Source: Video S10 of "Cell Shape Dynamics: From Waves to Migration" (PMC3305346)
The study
The authors film single Dictyostelium discoideum amoebae, extract the cell outline in every frame with a snake (active contour) algorithm, and measure how local shape and local boundary motion change as cells migrate.

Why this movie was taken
It illustrates the tracking method on one wild-type (AX3) self-aggregating cell migrating on a surface. The cell was dyed in the cytoplasm with CellTracker Green and imaged by confocal fluorescence (40x objective, a frame every 4 s). Only computed outlines are drawn, not the fluorescence. Solid black line: outline in the current frame. Dashed black line: outline in the next frame. Short red lines: every 20th tracking vector, joining a boundary point to its partner in the next frame. Each outline has 400 points, matched one to one by keeping their order and minimising the sum of squared distances; the vectors do not track membrane material. Front and back are not labelled. Single panel; duration 22 min; scale bar 5 µm; no printed clock.

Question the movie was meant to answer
How do the outline of a migrating cell and its individual boundary points change from one frame to the next?

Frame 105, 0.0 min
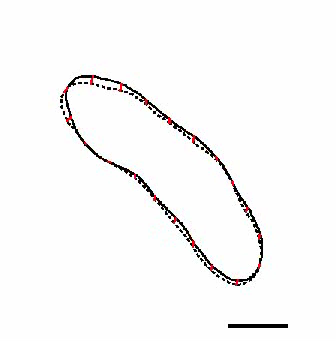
This is a single Dictyostelium amoeba at the stage when starved cells signal to one another with cAMP, become polarised and gather. Such a cell crawls on its cortex, a thin actin layer under the membrane. From other work, Arp2/3-driven actin assembly pushes protrusions out at the front, myosin II contracts the rear and restrains the sides, and adhesions to the surface turn these forces into movement. The experiment asks how this push and pull reshapes the boundary every 4 s; actin, myosin and cAMP are not imaged, so their roles here are inferred. Successive outlines are 4 s apart, so the labelled minutes run about 2.6 times too long: one labelled minute is about 23 s of cell time, and the rates and durations given here use the 4 s spacing.

The cell is already strongly elongated, about 22 µm by 6 µm, as expected of a polarised, aggregation-competent cell, with one gently indented flank. Over the next 4 s it moves mostly sideways: much of one long flank draws in while parts of the indented flank, and the adjoining edge of one tip, move out. The opposite tip changes most, retracting on one face by about 0.7 µm and extending on the other by about 0.5 µm, so it seems to be swinging. Part of the indented flank stays still, which argues against simple drift of the whole image. Neither tip clearly leads yet, so one interval cannot identify the front.

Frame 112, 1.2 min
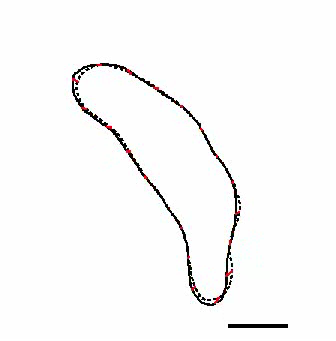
The cell has now revealed its polarity: the tip that was swinging is its rear, and the opposite tip is its front. The rear draws in by about 1 µm per 4 s for the first 12 s and the cell shortens to under 21 µm, before a narrow lobe, about half the body's width, bursts from the front at 0.5 min. The lobe's first step is its fastest, about 1.8 µm in 4 s, and further steps of 0.8–1.6 µm carry it on until 1.0 min, restoring a length of about 22.5 µm. The view re-centres on the cell, so advance is read from paired outlines.

Arp2/3-driven actin assembly probably builds the lobe while myosin II pulls in the rear. Its roughly 16 s of growth is typical of this organism, whose pseudopods grow for about 13 s on average (PMC2668753). Rear-first shortening would also fit contraction pushing cytoplasm forward, but outlines cannot separate the two. The flanks mostly hold their lines, so tracking vectors lying along them reflect point matching rather than membrane flow.

By 1.2 min the lobe's end has begun to recoil while its side facing the convex flank bulges, perhaps an early change of direction.

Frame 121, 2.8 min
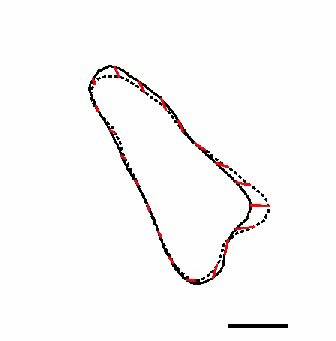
The cell is starting to turn: after 2.1 min it builds a second pseudopod on its convex flank, about 7–8 µm behind the first front, aimed some 70° away. The old lobe first keeps advancing toward that side (1.4–1.7 min). The flank then pushes out broadly at 2.1–2.3 min, focuses into a bulge by 2.4 min, and is a distinct pseudopod by 2.8 min, advancing about 1.5 µm in 4 s.

The side of the old front facing the new pseudopod recoils at 2.4 and 2.8 min. This fits two fronts competing, probably for actin regulators or through membrane tension. The new pseudopod grows over about 20 s and speeds up as it goes, which favours actin assembly over a single bleb, but outlines cannot exclude blebbing. Whether a cAMP cue prompted the turn is unknown.

The rear nearly pauses at 1.7 min, then draws in by up to about 1.4 µm per interval, suggesting contraction in bouts. The body shortens to about 20 µm and widens at the front.

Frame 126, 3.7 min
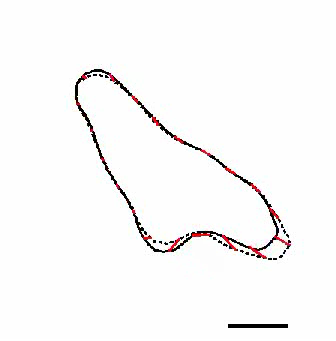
The cell is settling the contest between its two fronts: the new pseudopod becomes the leader while the old front shrinks to a stump. At 3.0 min the old tip collapses by about 1 µm in 4 s, as the new pseudopod's near side pushes out up to 2 µm and starts filling the cleft. The whole boundary then slows to 0.5 µm or less at 3.1 min. The new pseudopod resumes at 3.3 min and accelerates from about 1.0 to 1.6 µm per interval by 3.7 min, when the old tip recoils again by about 0.7 µm. The stump now projects under 2 µm beyond the cleft, about half its earlier reach.

The winner curves back toward the original heading, so the body axis swings by only about 20–25°, less than the pseudopod's initial 70°.

Actin assembly has probably shifted to the new front, leaving the old one to cortical contraction. In other Dictyostelium cells with two competing pseudopods, F-actin declines about 3 s before the loser stops and myosin filaments gather about 2 s before it retracts (PMC7877599). Old front and rear retract together during some strong advances, which fits cytoplasm redistribution, although shared membrane tension could also couple them.

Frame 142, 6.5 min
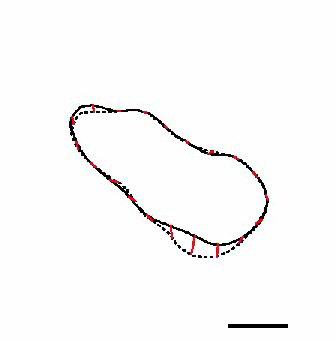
The cell has finished dismantling its old front and now steers by splitting the winning one, alternating sides. At 4.2–4.5 min the leading pseudopod sends out a lobe on its side facing the old stump, in steps of about 1.2 µm, and the stump flattens to a shoulder. Growth then switches to the opposite side, which surges by about 1.3 µm in 4 s at 4.9 min while the old stump draws in by about 0.8 µm. The front is two-lobed by 5.1 min. The opposite lobe keeps creeping at up to 0.7 µm per interval, while the side lobe stalls, recedes slightly at 5.9 min and is merged into a broad front by 6.5 min. A new bulge now bursts from the stump side, about 1.5 µm in 4 s.

Splitting of existing pseudopods with left-right alternation is known in Dictyostelium (PMC2668753), and here it probably keeps the net turn small: the axis swings only about another 10°. Local actin assembly probably shifts between lobes, but the latest bulge could be a bleb.

The rear keeps drawing in, up to about 1.2 µm per interval at 4.4 min, outpacing the front, so the body shortens from about 22 to 18 µm.

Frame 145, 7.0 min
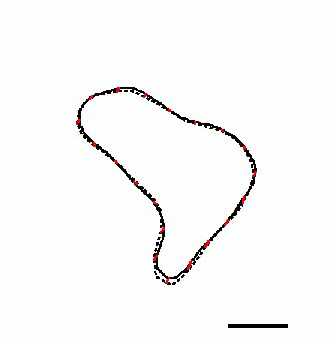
The cell turns its new side bulge into a full pseudopod, reviving the side of the old stump and opening another sharp turn. The bulge speeds up from about 1.5 µm per 4 s at 6.5 min to about 2.5 µm at 6.6 min, the fastest step so far, then slows to about 2 µm at 6.8 min and 0.5 µm at 7.0 min. It is now a finger roughly 5 µm long, some 70° off the body axis, with a notch at its base. Most of it grew in only about 12 s, close to the usual growth time of an actin-driven pseudopod, so actin assembly is likely; with steps this fast, bleb-assisted growth remains possible.

The former broad front stops advancing and draws back slightly at 6.6 min, so it has probably lost the competition for now. The companion fluorescence film of this cell shows a neighbour about 2–3 µm from that front, on the side away from the finger, so the encounter may also have prompted the turn. The rear retracts by about 1 µm per interval while the finger grows fastest, then almost stops as the finger slows. This strengthens the case for mechanical coupling, by cytoplasm flow or shared tension, without showing which end drives it.

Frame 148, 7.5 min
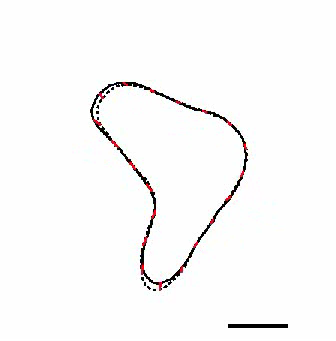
The cell now commits to its sharp turn: the finger takes over as leading pseudopod, while the broad front stays as a blunt shoulder that no longer advances. The finger speeds up again to about 0.9 µm per 4 s at 7.2 min, then holds near 0.7 µm. By 7.5 min it reaches about 6.5–7 µm beyond the notch, up from about 5 µm 12 s earlier, and has widened. This steadier growth, without the early burst, is what continued actin assembly would give and makes a single bleb less likely still.

The rear restarts, drawing in by about 0.7 µm per interval at 7.2 min and 1.1 µm at 7.3 min, when the shoulder also recoils slightly. The distance from rear to shoulder shrinks, so the cell probably supplies the finger by drawing cytoplasm from both. The rear's fastest pull comes after the finger slows, so any mechanical coupling between them is loose rather than strictly in step. The indented flank barely moves, suggesting the cell pivots around it, perhaps anchored there by adhesion.

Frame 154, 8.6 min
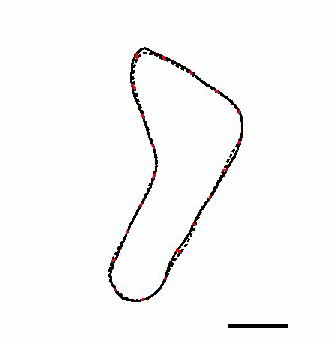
The cell is now pouring itself into the new front: the finger becomes its main arm, and rear and shoulder give up material to it. The finger's tip surges about 1.5 µm per 4 s at 7.7–7.9 min, slows to roughly 0.5 µm, picks up to about 0.9 µm at 8.2 min, and has nearly stopped by 8.6 min. It now reaches almost 12 µm beyond the notch, has a broader, rounded end, and veers toward the cell's concave side. These bursts suit pulses of actin assembly, though a bleb could have added to the first.

The rear draws in more steadily, 0.4–0.7 µm per interval until 8.4 min, mostly on its concave face, so it tapers to a point. The shoulder recoils at 7.9 and again at 8.2–8.4 min, probably through cortical contraction. The rear keeps pulling as the finger slows, further evidence of loose coupling. At 8.6 min nearly the whole boundary pauses, with the shoulder not yet fully absorbed.

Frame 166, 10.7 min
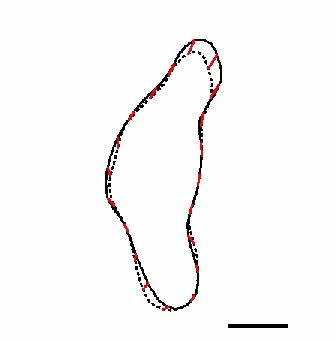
The cell finishes its sharp turn, then steers partly back by growing a new pseudopod from the finger's end. First it clears the old shape: rear and shoulder recoil together at 8.9–9.1 min, by up to 1.1 µm per 4 s, then mainly the shoulder at 9.3–9.4 min. By 9.6 min they form one rounded rear, probably a single contractile zone.

From a shortened body of about 20 µm, a narrow tip bursts out at 9.4 min by about 2.4 µm in 4 s and advances another 1.5 µm at 9.6 min, when a smaller bulge forms on the shoulder-side flank. The bulge stops expanding by 10.3 min, while the tip broadens, growing first toward the shoulder side (10.3 min), then the opposite side (10.7 min). Growth goes on for about 30 s, suggesting sustained actin assembly, possibly bleb-assisted at first.

The new front points roughly 35° back from the finger's heading, supporting alternating-side steering. The finger's former end is left as a flank bulge that stays nearly fixed on the surface, drawing in slightly at 10.7 min. The rear keeps retracting, reaching about 1.2 µm per interval, yet the cell lengthens to nearly 23 µm, so the front has outpaced it overall.

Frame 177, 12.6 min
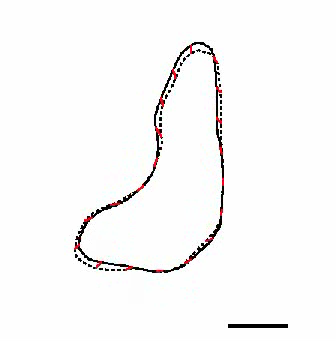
The cell is splitting its front again and has begun another sharp turn. Until 11.7 min the front pushes ahead, broadening and advancing by about 0.7–1.3 µm per 4 s. At 11.9 min both of its corners advance by roughly 0.5 µm, then the corner on the old finger's side wins: it bursts out by about 2.5 µm in 4 s at 12.0 min, adding more area than any earlier step, and by another 1.7 µm at 12.2 min. By 12.6 min it is a broad arm some 70–80° off the body axis, still extending along its leading face. The opposite corner now draws in slightly. Growth again swinging to the other side supports alternating-side splitting, probably through a local shift of actin assembly; a bleb may have helped the burst.

The rear retracts by about 0.5–1.5 µm per interval and makes one of its strongest pulls during the 12.0 min burst, so pull and push coincide here. The main body shortens from nearly 23 to about 20 µm as the arm fills, and the finger's remnant is absorbed into the flank. At 12.4–12.6 min the rear also shifts sideways, away from the arm, while the mid-body edges hold still. It may be swinging about an adhesion, but the companion fluorescence film shows a dim tail beside the rear that the outline may simply be taking in again.

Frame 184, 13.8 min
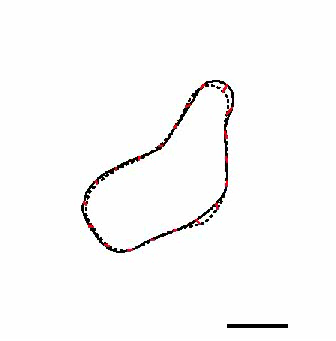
The cell completes its turn into the arm, then its front stalls while its rear keeps contracting. The arm extends by about 0.6–0.8 µm per interval at 12.6–13.1 min, and broadens from about 4 to 6 µm. At 13.3 min it has nearly stopped, yet the rear makes one of its fastest pulls, about 1.5 µm in 4 s, as the outer flank of the bend draws in by about 0.5 µm. The rear then slows to roughly 0.7 µm per interval and tapers to a narrow tail.

So rear contraction, probably myosin II-driven, can outlast front growth, again showing loose coupling. The cell shortens to about 17 µm and its outline area falls by just over a fifth within half a minute; displaced cytoplasm may thicken the cell or lie outside the confocal plane.

At 13.8 min the arm's end holds or recoils slightly, and a small bulge, about 0.7 µm, appears on the outer flank near the losing corner. It may be another side switch, but one interval cannot show whether it will last.

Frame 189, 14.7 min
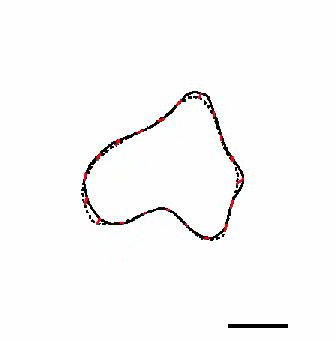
The cell turns the small outer-flank bulge into a second front, confirming the side switch suspected at 13.8 min. The bulge creeps out at 14.0 min, accelerates to about 1.4 µm per 4 s by 14.1 min, and splits at 14.3 min into a tail-side corner and an arm-side lobe. The lobe takes the next surge (about 1.5 µm at 14.5 min), while the corner stalls, then recoils by about 0.4 µm. Repeated pushes over about 20 s suggest sustained actin assembly, though blebs could add to the fastest steps.

The tail retracts throughout, peaking at about 1.3 µm per interval at 14.3 min as the bulge surges. Outline area stays nearly constant, so cytoplasm is probably being transferred from tail to new front; the cell shortens to about 13–14 µm and becomes three-cornered.

The arm's end draws in slightly at 14.3 min but advances about 0.5 µm at 14.7 min as the lobe nearly stops. The two fronts still compete, with no clear winner.

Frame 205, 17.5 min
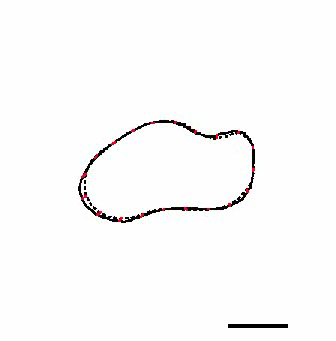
The cell is reversing its polarity: the arm's end, its recent front, becomes the retracting end, while the opposite end becomes the new front. The contest open at 14.7 min first favours the arm, which is still creeping forward at 15.2 min as the lobe collapses by about 0.9 µm in 4 s and the old tail draws in by about 0.6 µm. Almost the whole boundary then pauses at 15.5 min. At 15.7 min the tail-side corner, which had recoiled, restarts with a step of about 1 µm and keeps advancing, more slowly, until 16.1 min while the lobe's remnant retracts beside it. Both ends advance together at 15.9 min, so the cell is briefly two-fronted before the switch.

The arm's end then draws in by about 0.6 µm at 16.4 min, pauses, and resumes at 17.5 min. The new front widens and raises a corner by about 0.8 µm at 17.3 min before nearly stopping. The old tail is now just a rounded flank hump. The cell lengthens from 13 to about 16 µm, then shortens to 15 µm.

Actin assembly probably shifted to the revived corner and contraction to the former arm. Over this minute the cell's centre moves only about 1 µm, so the new polarity is still weak; whether cAMP prompted the reversal is unknown.

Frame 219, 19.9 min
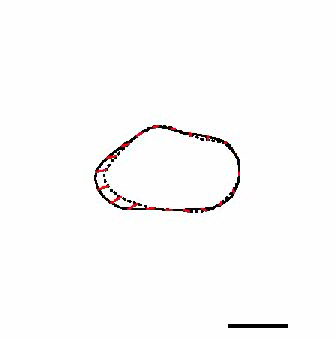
The cell has not consolidated the reversal suggested at 17.5 min: it keeps a retracting rear but builds no sustained front in the imaged plane. The former arm's end draws in by about 0.5 µm per interval at 17.8–18.3 min, nearly stops at 18.9 min, then resumes in bouts. At 19.9 min it makes a faster pull, about 0.9 µm in 4 s across the whole end, while the opposite end hardly moves. That supposed new front instead loses its raised corner and draws in slightly.

So contraction, probably myosin II-driven, now outweighs actin-driven protrusion. The cell shortens from about 15 to 12 µm, both flank indentations smooth out, and its outline area falls by about a quarter in just under a minute. In the companion fluorescence film the cell does not brighten as it shrinks, so cytoplasm has probably left the confocal plane, for instance into cell height, rather than becoming concentrated. This may be a pause between pseudopods, but weakened adhesion, light stress or a changed cAMP signal could also explain it. A response to a sudden cAMP rise, in which Dictyostelium cells round up briefly, cannot be ruled out on timing alone, and nothing here reports cAMP.

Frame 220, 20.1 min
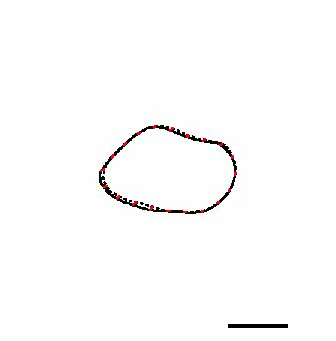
The cell's rear slackens for one 4 s interval after its fast pull, and no pseudopod forms in the imaged plane to use the space it freed. From about 0.9 µm in 4 s at 19.9 min, the rear slows by 20.1 min to roughly 0.3 µm, and the retraction is now limited to the rear tip and one adjoining flank. This uneven pull tapers the rear and leaves most of the cell body toward the opposite end, which holds its position.

The cell is about 11.5 µm long after that pull. A shallow dip has returned on the flank between the old tail's hump and the supposed front, and its hump side moves out by only about 0.2 µm, too little to call a protrusion. Uneven myosin II contraction with weak actin-driven protrusion is a likely reading, though slow release of adhesions at the rear could also pace the retraction, and one slow interval cannot show whether the fast pull has ended or only hesitated.

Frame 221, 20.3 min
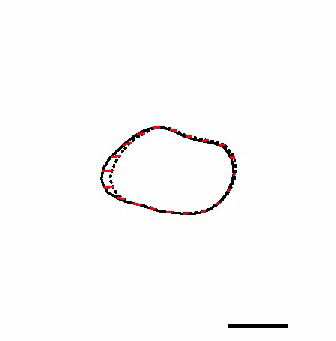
The cell's rear resumes its fast contraction only about 8 s after the pull at 19.9 min. The rear tip draws in by about 0.7–0.8 µm in 4 s, close to the 0.9 µm of 19.9 min and above the 0.3 µm of 20.1 min, so the slow interval looks like a brief hesitation in a continuing retraction rather than a gap between well-spaced pulses. The pull also changes place: it now spans the tip and the flank leading to the old tail's hump, while the opposite flank, which retracted at 20.1 min, holds still. The tapered rear is therefore becoming blunt.

Myosin II probably contracts one part of the rear cortex and then another, though adhesions letting go one after another would look similar.

The supposed front edges outward by at most about 0.2 µm, near the limit of outline precision. The rear's pull is thus still not producing a pseudopod in this plane. The cell, now about 11 µm long, keeps shortening; the displaced cytoplasm probably leaves the confocal plane.

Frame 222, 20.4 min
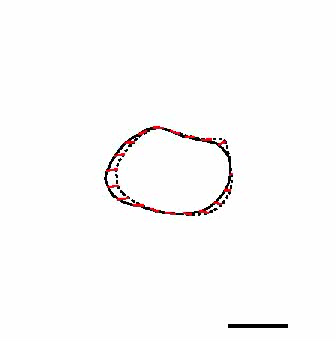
The cell has begun to protrude again while its rear keeps contracting, the first clear push at the supposed front since its advance stalled around 17.5 min. Both corners of that end move out, by roughly 0.5 µm in 4 s, while the edge between them hardly moves. The corner beside the dipped flank sharpens to a point, and the opposite one advances as a broader arc. This is above the 0.2 µm shifts seen before, but one interval cannot show whether either will become a pseudopod. In the companion fluorescence film a dim spot has just appeared a short way beyond the pointed corner, outside the outline, so part of the cell is probably already extending out of the confocal plane there.

The rear pulls in by about 0.9 µm, now across its tip and both adjoining flanks. The cell is about 10.5 µm long and still shortening.

Contraction, probably myosin II-driven, may be forcing cytoplasm into the weaker corners. Local actin assembly could equally explain the growth, and fits the pointed corner better than a rounded bleb would.

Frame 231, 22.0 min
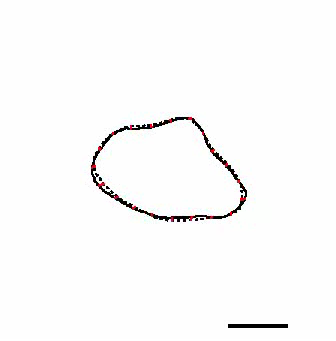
The cell has recovered and now protrudes strongly from the end that became its front at 17.5 min. The reversal has therefore held, and the weak spell at 19.9 min was probably a pause between pseudopods. At 20.6 min the outline sends a pointed tip from that end, about 2.8 µm in 4 s, while the rear retracts by about 0.7 µm; the front pushes on by another 1.3–1.9 µm per interval at 21.0–21.1 min. At 21.3 min a second lobe appears abruptly on the dipped flank, about 2 µm, as one side of the tip collapses by over 1 µm. The lobe then holds, the first front regrows by about 0.5–0.7 µm per interval, and movement slows to 0.4 µm by 22.0 min, with no winner.

The companion fluorescence film changes how these jumps read. The lobe was already present as a separate dim spot for about 20 s before the outline took it in, and a faint haze lies ahead of the pointed tip. Both protrusions therefore probably grew partly above or below the focal plane, and their sudden steps overstate growth speed, so they are poor evidence for pressure-driven bursts.

The cell lengthens to about 13 µm and its outline area recovers by about a third in 36 s, so cytoplasm probably returned to the plane as the cell spread again.

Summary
A crawling Dictyostelium amoeba pushes out pseudopods at its front and pulls in its rear. From other work, Arp2/3-driven actin assembly powers the push and myosin II the pull; neither was imaged here. Outlines are 4 s apart, so the 22 labelled minutes last about 8.4 min; times below are labels. The cell began elongated (about 22 by 6 µm) and showed its front by 1.2 min. It steered mainly by growing competing pseudopods: a second front won from 2.8 to 3.7 min, a side bulge at 6.5 min became the leading finger by 7.5 min, and new fronts redirected the cell at 9.4–10.7 and 12.0–13.3 min. Losing fronts stalled, recoiled and were absorbed, while the rear retracted in bouts. Until 14.7 min the cell's centre covered about 40 µm, roughly 7 µm per true minute. It then became short and three-cornered, by 17.5 min had reversed polarity, its recent front becoming its rear, and slowed to about 1.4 µm per true minute. In-plane protrusion nearly ceased by 19.9 min and the cell shrank to about 10 µm long at 20.6 min. It then protruded again, ending at about 13 µm with two fronts still competing.

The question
The movie answers this clearly for outline shape, but only partly for individual points. In a typical 4 s step, motion is concentrated in one or two regions while much of the boundary holds still. At 6.5 min a side bulge advances about 1.5 µm as the rear corner draws in; at 12.0 min the front's winning corner bursts out 2.5 µm as the rear retracts 1.5 µm; at 19.9 min one end retracts about 0.9 µm with little advance elsewhere; at 22.0 min movement slows to 0.4 µm. Steps range from almost zero to about 2.5 µm (6.6, 9.4, 12.0 min). The larger jump at 20.6 min and the lobe at 21.3 min are less secure: companion fluorescence shows dim, probably out-of-focus parts of the cell at both sites, the lobe about 20 s before the outline included it. Vectors along still flanks reflect matching, so they cannot show membrane flow or the forces responsible.

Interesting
1. New fronts often arise on alternating sides (2.8–6.5, 9.4–12.6 min) and grow for about 12–30 s. In other work alternating steps outnumber same-side ones about threefold, growth averages 13 s (PMC2668753), and a memory of the last pseudopod lasts about 20 s (PMC7877599). Yet a neighbouring cell sat about 2–3 µm from the losing front as the 6.5 min turn began, so contact may also steer. Moderately sure of the pattern, unsure of the cause; image Ras activity and F-actin in isolated cells and in cells meeting neighbours.

2. Rear retraction sometimes accompanies front growth (6.6, 12.0 min) but can outlast it (13.3 min) or occur almost without it (19.9 min). The ends may be coupled loosely through pressure or membrane tension. Fairly sure of the timing, unsure of the mechanism; image myosin II with adhesion sites, and repeat in myosin II-null cells.

3. Outline area falls by more than half between 12.9 and 20.6 min (about 3 true minutes), then recovers by about a third by 22.0 min, alongside a polarity reversal that held. The cell does not brighten as it shrinks, so cytoplasm probably leaves the confocal plane: the cell may round up and respread, perhaps with weakened adhesion or a changed cAMP signal. Sure of the in-plane loss, unsure of the volume and cause; test with fast 3D imaging, adhesion imaging and a cAMP-signalling reporter.

